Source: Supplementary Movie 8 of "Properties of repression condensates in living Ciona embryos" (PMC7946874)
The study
The authors electroporate fertilised eggs of the sea squirt Ciona intestinalis (type A, also called Ciona robusta) with plasmids that express fluorescent fusion proteins in the ectoderm (Sox1/2/3 enhancer), and film nuclei of living early embryos by confocal microscopy. They study Hes.a, a DNA-binding repressor that works with the corepressor Groucho and appears as bright puncta in the nucleus.

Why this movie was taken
It is one of a set of close-ups of puncta, filmed with wild-type Hes.a in untreated embryos, wild-type Hes.a after drug treatment, and a mutant that cannot bind DNA. This one shows wild-type Hes.a::mNeonGreen in an embryo in seawater with 0.1 µM latrunculin A, which disrupts F-actin; embryos were mounted and imaged immediately after the seawater was changed. Single panel, greyscale: brighter means more Hes.a. Each frame is a maximum intensity projection, so depth is flattened. 20 frames; no clock or scale bar is seen in the frames supplied, and the frame interval is not stated.

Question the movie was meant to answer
How do individual Hes.a puncta behave over time, alone and relative to each other, when F-actin is disrupted?

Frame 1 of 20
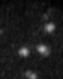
Inside an ectodermal nucleus of an early Ciona embryo, Hes.a is concentrated in a few compact puncta. Hes.a is a bHLH repressor; Hes-family proteins generally bind DNA as dimers and recruit Groucho through a C-terminal WRPW motif, so each punctum is probably a local pool of repressor and corepressor, perhaps held together by many weak contacts and anchored to chromatin at target genes. Such an assembly could exchange molecules with the nucleoplasm and fuse with or split from its neighbours, or stay apart if its chromatin tether holds it.

Latrunculin A binds actin monomers and prevents filament growth, so the experiment asks whether F-actin, inside the nucleus or pulling on it from the cytoplasm, moves puncta, restrains them or affects their meeting. Because imaging began right after the seawater change, actin loss may still be in progress.

At this point Hes.a puncta are clearly intact: three bright, roughly round ones stand well above a weak nucleoplasmic signal, with fainter ones nearby. One bright punctum has a dimmer shoulder, and another is a touching pair of unequal lobes. These could be puncta fusing, separating or simply stacked in depth, which the flattened projection cannot distinguish. Motion cannot yet be judged.

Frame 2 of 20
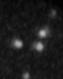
Hes.a puncta move relative to one another instead of travelling as one rigid set. All three bright puncta shift the same way sideways, which suggests some drift or turning of the whole nucleus. If nearest neighbours are the same puncta, though, their spacing also changes: the upper punctum and the central one close to little more than half their former separation without touching, while the third moves slightly away from the central one. This is probably local jostling of chromatin-bound assemblies, although a nucleus tilting in depth could also alter projected distances.

The three puncta remain compact and similarly bright, so the Hes.a pools persist through the movement at this early stage of latrunculin exposure. The central punctum's shoulder has gone from its original side, and a faint haze now lies opposite. The former touching pair appears as one spot at the crop edge; fusion, overlap or loss of one lobe are all possible. Without an untreated comparison, none of this motion can be assigned to actin loss.

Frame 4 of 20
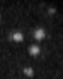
Hes.a puncta approach and part again without merging: the upper and central puncta, which had drawn close, reopen by roughly a quarter and stay separate. The central punctum moves toward the lower one, while the left and lower puncta shift the opposite way, so simple drift of the nucleus cannot explain the motion; tilting in depth still might contribute. The upper punctum first moves away from the left one and then returns closer than before, which looks more like back-and-forth jostling than steady transport. Chromatin tethering could produce such limited excursions, but this is a guess.

The Hes.a pools also change outline while persisting. The left punctum briefly shows two lobes and is compact again one frame later, and the upper one becomes broader and dimmer, perhaps through internal rearrangement or a change in depth. The lower punctum, back from the crop edge, is again two-lobed, which weakens the earlier suggestion that its lobes had fused or that one was lost.

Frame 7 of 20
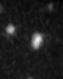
Two Hes.a pools that earlier approached and parted now come together and appear to begin fusing. The upper and central puncta close step by step, from separate to adjoining to joined by a dim bridge, and then form one elongated body with a continuous bright core. Its peak is brighter than either punctum was before, but single puncta also flicker in peak brightness, so the stronger evidence is the total: the body carries roughly the signal of both pools together. Stacking in depth would tend to hide one pool behind the other in a maximum projection and lower that total, so real contact is favoured, though overlap is not excluded.

Hes.a and Groucho may be mixing across the contact, as in liquid-like condensates, but the body has not rounded up, so coalescence is incomplete or resisted, perhaps by chromatin. Any tether must be loose enough to permit contact, so the earlier excursions need not mark a fixed limit.

The left and lower puncta move away from this pair, so nuclear drift alone does not explain the meeting. Contact occurs in latrunculin. In frog oocyte nuclei, nuclear actin keeps liquid-like bodies apart and latrunculin A lets them coalesce (PMC4649616), so actin loss could plausibly ease this meeting, but the movie has no actin readout to show it.

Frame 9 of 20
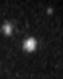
The joined Hes.a body stays together and becomes more compact, which strengthens the case that the two pools are coalescing. It first pushes out a dimmer side lobe, then shortens from a clearly elongated form into a nearly round one while its projected area and peak brightness stay roughly the same, as expected if Hes.a is redistributed within the body rather than lost. Surface tension in a liquid-like condensate could drive this. The rounding is incomplete, though: a shoulder remains and the brightest part is off-centre, so mixing may be slow or chromatin may still hold parts of it. A two-lobed body turning in depth could also look rounder in projection.

The left punctum broadens into lobes and then narrows again without meeting a visible partner, so changing outline alone does not signal fusion. Its distance from the joined body shrinks and then partly reopens, so jostling continues. The lower punctum has left view, by drift or by dispersal.

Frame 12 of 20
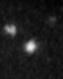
The joined Hes.a body now behaves as one punctum, extending the case for coalescence. Its off-centre peak and shoulder give way to a single bright core by the next frame, and the core persists while the outline alternates between oval and rounder. Relaxation of a deformable condensate fits this, though an unchanging assembly turning in depth could still contribute.

The left Hes.a pool remains unsettled. It becomes compact with a faint spot beside it, then spreads into two touching lobes of similar brightness, dimmer than the compact form. Hes.a may be redistributing as the pool splits, or a second pool may have moved alongside it. Because lobes recur here, this could also be a lasting pair of pools turning in depth. Its distance from the joined body shrinks, reopens and ends nearly unchanged, and the two never come near enough to touch, so this is jostling and not a test of whether they can fuse.

The small upper-right punctum first brightens, then fades and blurs, which movement through the imaged depth would explain more simply than steady dispersal; bleaching alone is unlikely, since the joined body stays bright.

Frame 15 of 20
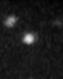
The joined Hes.a body remains one connected assembly but its outline still changes quickly. It gains a dim side, spreads into a broad lobe toward the left pool while its bright core persists, then becomes compact and nearly round again within a frame. A cohesive condensate pulled by chromatin and recoiling could do this. However, the body's total projected signal rises with the lobe and falls by about a quarter when the lobe goes, whereas recoil within the imaging plane should leave the total nearly unchanged. Turning in depth, or a second Hes.a pool moving out from behind the body and back, therefore probably contributes.

The left pool approaches to about 70% of its starting distance, then moves back without touching the body, so this pair is again jostling. It dims sharply at closest approach, brightens when compact, then dims and broadens again. Recovery excludes bleaching as the main cause; movement in depth is likely, with internal redistribution possible. The faint upper-right pool also re-forms a compact spot before blurring again, which weakens the idea that it had dispersed. Finally, the left and joined pools shift the same way, suggesting some nuclear drift.

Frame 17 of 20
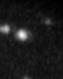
The left Hes.a pool again closes on the joined body without fusing. Their separation falls in two similar steps to about 70% of its value at the start of this interval, while a dark gap remains. All three visible pools shift sideways together, suggesting nuclear drift, but the left pool also moves down as the joined body moves up, and the joined body's spacing to the upper-right pool changes much less. Local chromatin motion or tilting in depth could produce this.

During the approach both pools briefly show dim extensions on their facing sides, then the joined body regains a compact, brighter core. Either loosely held Hes.a reaches outward and recoils, or fainter pools lie nearby; no continuous bridge shows transfer. The left pool becomes compact, then two-lobed again, so it still behaves as a divided assembly.

The upper-right pool re-forms a distinct spot, and a punctum reappears at the lower crop edge. If it is the earlier lower one, drift explains its absence better than dispersal.

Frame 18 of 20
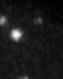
The left Hes.a pool ends its latest approach by swinging away without having touched the joined body, so this pair is still jostling. It rises sharply while the joined body keeps nearly the same height; their separation reopens modestly, by an amount the crop makes uncertain, and no bridge forms. All three upper pools shift the same way sideways, by unequal amounts, while the lower punctum barely moves along the crop edge. Drift plus tilting of the nucleus could explain the unequal sideways shifts, but the left pool's rise points to additional local motion, probably of the chromatin it sits on. Because the crop now cuts that pool, its two lobes can no longer be judged.

The joined body stays cohesive and deforms again: its bright core broadens and its outline becomes angular, with a short bulge away from the left pool. Uneven chromatin pulling or internal redistribution of Hes.a could produce this, as could turning in depth. The lower punctum again shows a dim side extension, which hints that it is the earlier two-lobed one, though only its edge is in view.

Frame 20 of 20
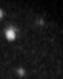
The joined Hes.a body ends the movie still cohesive but not settled. It widens until a notch splits its upper edge into two shallow lobes and its peak dims, then becomes a compact oval with a single core and a dim fringe on the side where the notch was. The notch may be a trace of two incompletely mixed pools, or chromatin pulling on one condensate; turning in depth could also expose it. Either way the body does not come apart.

The left pool approaches once more, to roughly three quarters of its starting distance and with a dim extension toward the joined body, then rises away to at least a tenth beyond where it started, now mostly outside the crop. The lower punctum meanwhile comes closer and is now wholly in view, mainly as one spot, so its two lobes are not a fixed feature.

Under latrunculin, then, puncta persist, move and deform, and the one pair that made clear contact stayed joined to the end. In the study's untreated companion movie two Hes.a puncta also come into contact but part again within a few frames. That contrast fits F-actin helping to keep puncta separate, although it rests here on one pair in each movie.

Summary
Hes.a, a DNA-binding repressor that works with Groucho, gathers into compact nuclear pools, probably held together by weak protein contacts and anchored to chromatin. Three bright puncta and several fainter ones are already present at frame 1. The pools move independently as well as with apparent nuclear drift: the upper and central puncta draw close by frame 2 and part by frame 4. They meet again and form one elongated, brighter body by frame 7, which becomes nearly round by frame 9 and has a single core around frame 12. The body carries about the signal of both parents and never separates again, so coalescence of two soft condensates is the best reading, although overlap in depth is not fully excluded. The joined body keeps changing outline (a transient lobe at frame 14, a notch at frame 19), partly through turning in depth, and is compact at frame 20. The left pool, often two-lobed, repeatedly approaches it without touching, most clearly at frames 13, 17 and 19, then swings away. Fainter pools come and go, probably through movement in depth and drift.

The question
During latrunculin treatment, individual Hes.a puncta persist while changing outline, jostle relative to one another, and one pair fuses (frames 4–7, rounding by frame 9) and stays fused to frame 20. The left pool's near approaches never closed the gap, so they do not show that contact can fail to produce fusion. No clear, lasting split is seen.

The companion movies supply the comparison. In the untreated embryo, two wild-type puncta stay close, touch at frame 16 and are apart again by frames 18–19; none of its pairs merges. The authors title that movie the inability of Hes.a droplets to fuse, and this one their fusion after latrunculin. Puncta in the untreated movie also change outline and become lobed, so lobing is not an effect of the drug. The contrast supports F-actin restraining fusion. It fits frog oocytes, where nuclear actin holds liquid-like bodies apart and latrunculin A lets them coalesce (PMC4649616). Limits remain: one nucleus per movie, no actin readout, flattened depth and an unstated interval, so neither true speeds nor a nuclear as opposed to a cytoplasmic action of actin can be established.

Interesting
First, the fusion roughly conserves Hes.a. The joined body's signal is about twice that of one parent, and its width about 1.2 times, close to the 1.26 expected when two equal spheres merge at constant volume. I am moderately confident, since projection and blur affect both values. Summed 3D intensity before and after contact would test it.

Second, puncta appear to move more in latrunculin. From frame to frame, bright puncta shift relative to each other about twice as far as in the untreated movie. Loss of an actin mesh could loosen chromatin or the nucleus, giving more encounters as well as more successful ones. Confidence is low, because equal frame interval and magnification are assumed and nuclear turning contributes. Tracking in 3D against labelled chromatin, with a washout, would test it.

Third, DNA binding and actin may both hold puncta apart. In the companion movie of the mutant that cannot bind DNA, two larger droplets touch at about frame 6, keep a neck until about frame 12 and are round by about frame 16, without latrunculin. Modelling of nucleoli likewise finds that the chromatin network hinders coalescence (PMC8613291). Actin might act by steadying the chromatin that DNA-bound puncta sit on. Confidence is low; combining the mutant with latrunculin would show whether the effects add.

